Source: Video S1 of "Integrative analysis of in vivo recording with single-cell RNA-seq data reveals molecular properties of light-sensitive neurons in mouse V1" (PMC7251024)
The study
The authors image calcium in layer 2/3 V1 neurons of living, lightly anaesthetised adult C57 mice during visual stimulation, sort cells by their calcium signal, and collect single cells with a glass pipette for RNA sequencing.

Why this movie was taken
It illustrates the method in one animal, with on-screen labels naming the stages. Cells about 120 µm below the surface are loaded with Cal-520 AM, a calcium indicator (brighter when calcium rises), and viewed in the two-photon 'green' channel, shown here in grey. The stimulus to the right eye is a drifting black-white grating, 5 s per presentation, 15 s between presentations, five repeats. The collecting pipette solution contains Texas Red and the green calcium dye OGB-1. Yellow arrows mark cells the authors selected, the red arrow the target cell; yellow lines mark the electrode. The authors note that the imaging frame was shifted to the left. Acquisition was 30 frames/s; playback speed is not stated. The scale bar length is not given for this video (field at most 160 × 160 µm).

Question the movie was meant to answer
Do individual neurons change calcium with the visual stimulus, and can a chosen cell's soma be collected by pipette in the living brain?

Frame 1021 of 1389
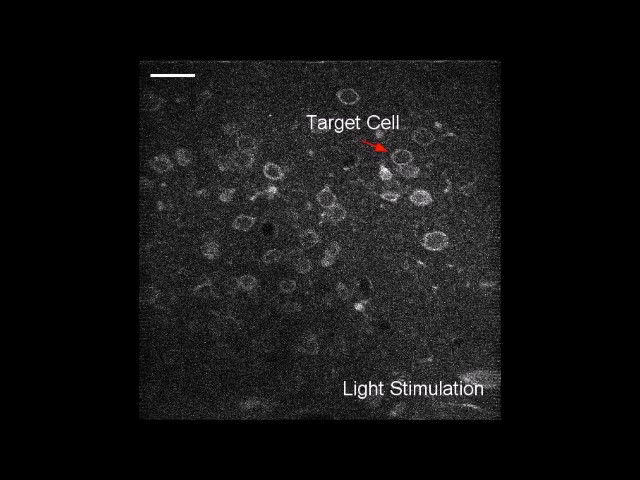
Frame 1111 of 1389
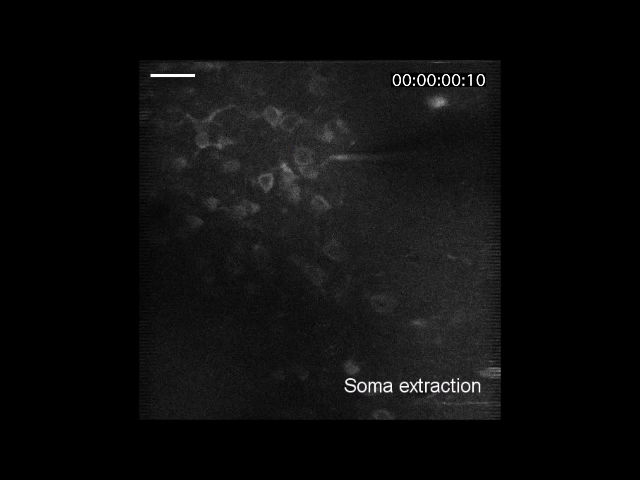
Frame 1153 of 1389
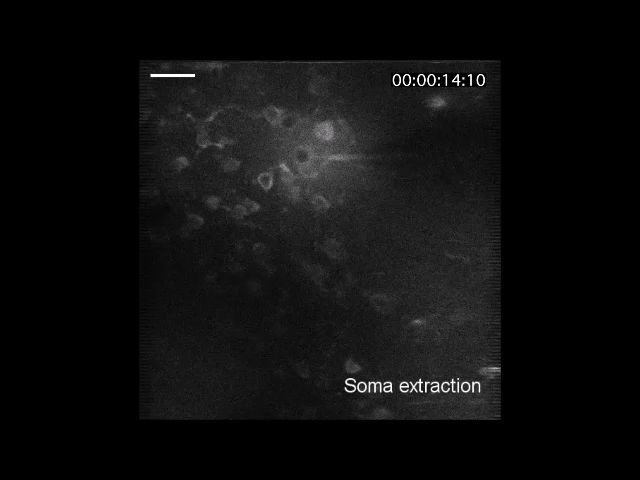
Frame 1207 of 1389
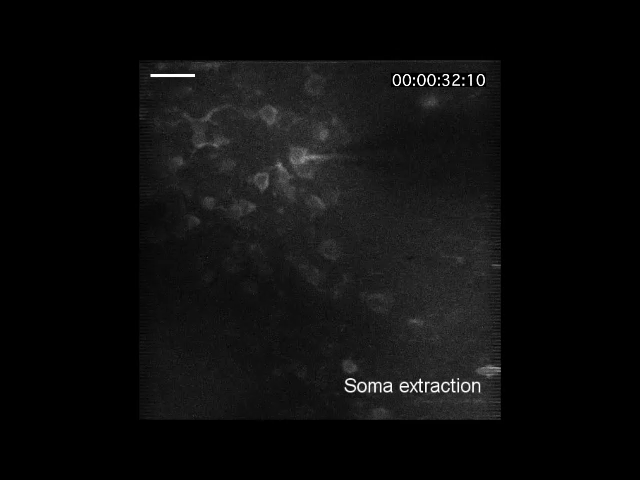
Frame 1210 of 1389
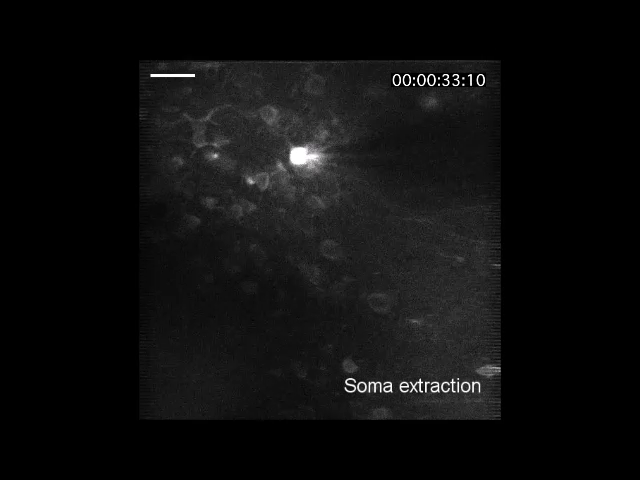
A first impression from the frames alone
The most reliable visual responder brightens reversibly with each of two puffs of pipette solution. Frames: during the first puff (about 12 s on the collection clock) this soma becomes a bright filled disc. It stays about 60% above its start while the haze thins, falls back over about 7 s, then rises by about a third with the second puff at 25 s and falls again. The target is nearer the jet but keeps a dark nucleus, and more distant somata change little. Inference: full reversal argues against lasting dye entry and favours a calcium rise caused by pressure, potassium or another component of the solution, perhaps in an especially excitable cell. If so, the collection method activates neurons just before their RNA is taken. Out-of-focus dye haze and a pressure-driven depth shift are the main alternatives.

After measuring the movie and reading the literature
A neuron glows when a nearby pipette puffs
One neuron beside the cell being collected brightened with both squirts of pipette solution and then faded, but its glow followed the surrounding dye so exactly that a true calcium response cannot be told from a dye or focus effect.

The test named in advance as a refutation came out against a simple calcium reading. As the clouds of pipette solution clear, the extra glow of the upper neuron is strictly proportional to the haze around it, with the same slope in both puffs (2.12 and 2.13, r = 1.00). The tests that could still rescue calcium (z-stack, red volume marker, dye-free puff, receptor block) cannot be run here.

What is seen is secure. Before the chosen cell is broken open, two clouds leave the pipette at about 12 and 25 s. One neuron, Cell 2 of Fig. 1, rises to 1.98 of its start, is still 1.73-1.84 while the cloud thins, returns to about 1.1 and rises again to 1.50. Its excess over the surround is 28.7 and 10.4 pre-puff standard deviations. It is 1 of 10 somata measured: the other 9 show no clear excess, though only four of them sat in comparably strong haze. The target's nucleus stays dark (1.04-1.09), but its cytoplasm is masked by the cloud.

What it means is open. For calcium: the slope is twice what overlying haze can add, the glow fills a soma-shaped disc with a clear edge, and its size lies within the cell's own visual responses (1.35-2.38). Against calcium: it has no time course of its own; it fades more slowly (2.8 s) than visual responses (1.2-2.0 s); and it is weighted to the rim, whereas visual responses favour the core. A leaky cell or fluid pocket that fills and empties with dye would give this proportionality, although nothing else suggests damage. A depth change is also live: only the cap of the soma was in plane at rest, and the added disc is wider and off-centre from it. I give calcium about 45%, dye compartment 35%, depth change 15%.

The cause is untested. The solution contains about 135 mM potassium and ATP, and pressure is an alternative. In the nearest paper opened, pipette deformation of cultured neurons raised calcium in about a third of neighbours, while diffusing pipette solution did not act on the cell beneath. An effect on the sequenced RNA is not supported: the glowing cell was not collected, and rupture follows about 20 s after the first puff, whereas potassium-induced Arc transcripts peak near 30 min in culture.

The paper reports none of this in the text passages, Figs 1-4 or supplement legends examined, and its other three movies cannot test it. It is a real, repeatable brightening in one cell, of modest interest until dye and focus are controlled.

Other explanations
(a) Dye in a compartment of soma size (leaky cell membrane or fluid pocket) that fills and empties with the surrounding dye, about 35%. For: same slope in both puffs, short lag at onset, slope above 1 as expected if dye fills a whole volume while neuropil offers only the narrow extracellular fraction (established knowledge), reversible. Against: the cell was a healthy visual responder earlier and 9 of 9 other somata exclude or do not exceed dye; no independent sign of leak.
(b) Tissue swelling or depth shift that brings a larger section into plane, about 15%. For: at baseline only a small bright cap is cut, its centroid (327.9, 134.5) differs from that of the added disc (325.0-325.3, 133.5-133.8), and the disc is rim-weighted; template match drops to 0.38-0.77. Swelling could also scale with haze. Against: the centre also rises (slope 1.8-2.0) instead of darkening. Not excluded without z-stacks.
(c) Plain out-of-focus haze, 3%: slope 2.1, not at most 1.
(d) Coincident spontaneous or visual event, 2%. No event above 4 sd in 35 s off time; but that window excludes the film's opening, where this cell is already decaying from a transient before the first 'Light' label, so it is not silent outside labelled stimuli. Tracking the cloud twice makes coincidence unlikely.
(e) Display scaling or repeated frames, <1%.

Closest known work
Nearest: PMC10673841 (opened by passages): in cultured neurons, a pipette under pressure deforming one neuron raises its calcium and that of about a third of neighbours. Same: a patch pipette activating non-target neurons. Differs: in vitro, target always responds, plateaus about 42 s, and letting pipette solution diffuse from 5 um above did NOT evoke them, which counts against a chemical cause here.
PMC9396413 (opened): raised KCl raises calcium and induces immediate-early genes in culture, Arc pre-mRNA peaking at 30 min. Same: potassium as stimulus; differs in preparation and timescale.
PMC7922023, PMC6532332, PMC5584670 (opened by passages): in vivo shadow/two-photon targeted patching with ejected dye solution; passages found report no neighbour calcium response. PMC5714881 (opened, keywords found nothing).
Left as new: only that one V1 neuron in vivo brightens reversibly with each of two puffs before single-cell collection; whether this is calcium is unresolved.

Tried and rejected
My first reading put calcium at 70% from haze subtraction alone; the proportionality test lowered it. 'Dose-dependent' and 'especially excitable' are dropped: two puffs, one cell. 'Reversal argues against dye' is dropped: dye in an open compartment also reverses; only lasting uptake is excluded.
Global alignment with a fixed mask missed the second rise because the cell drifts 6-7 px; replaced by tracking. Target tracking fails inside the cloud, so the target at 1147-1150 and 1186 is unusable and its rim is masked: it is 'no excess seen', not 'no response'. Tracking of the upper cell at 1147-1156 was replaced by a neighbour's x drift.
Positive control: the same kind of soma-minus-surround measure finds this cell's visual responses in 5 of 5 presentations. At rupture two compact structures to the left flash and fade; dye-filled processes not excluded.

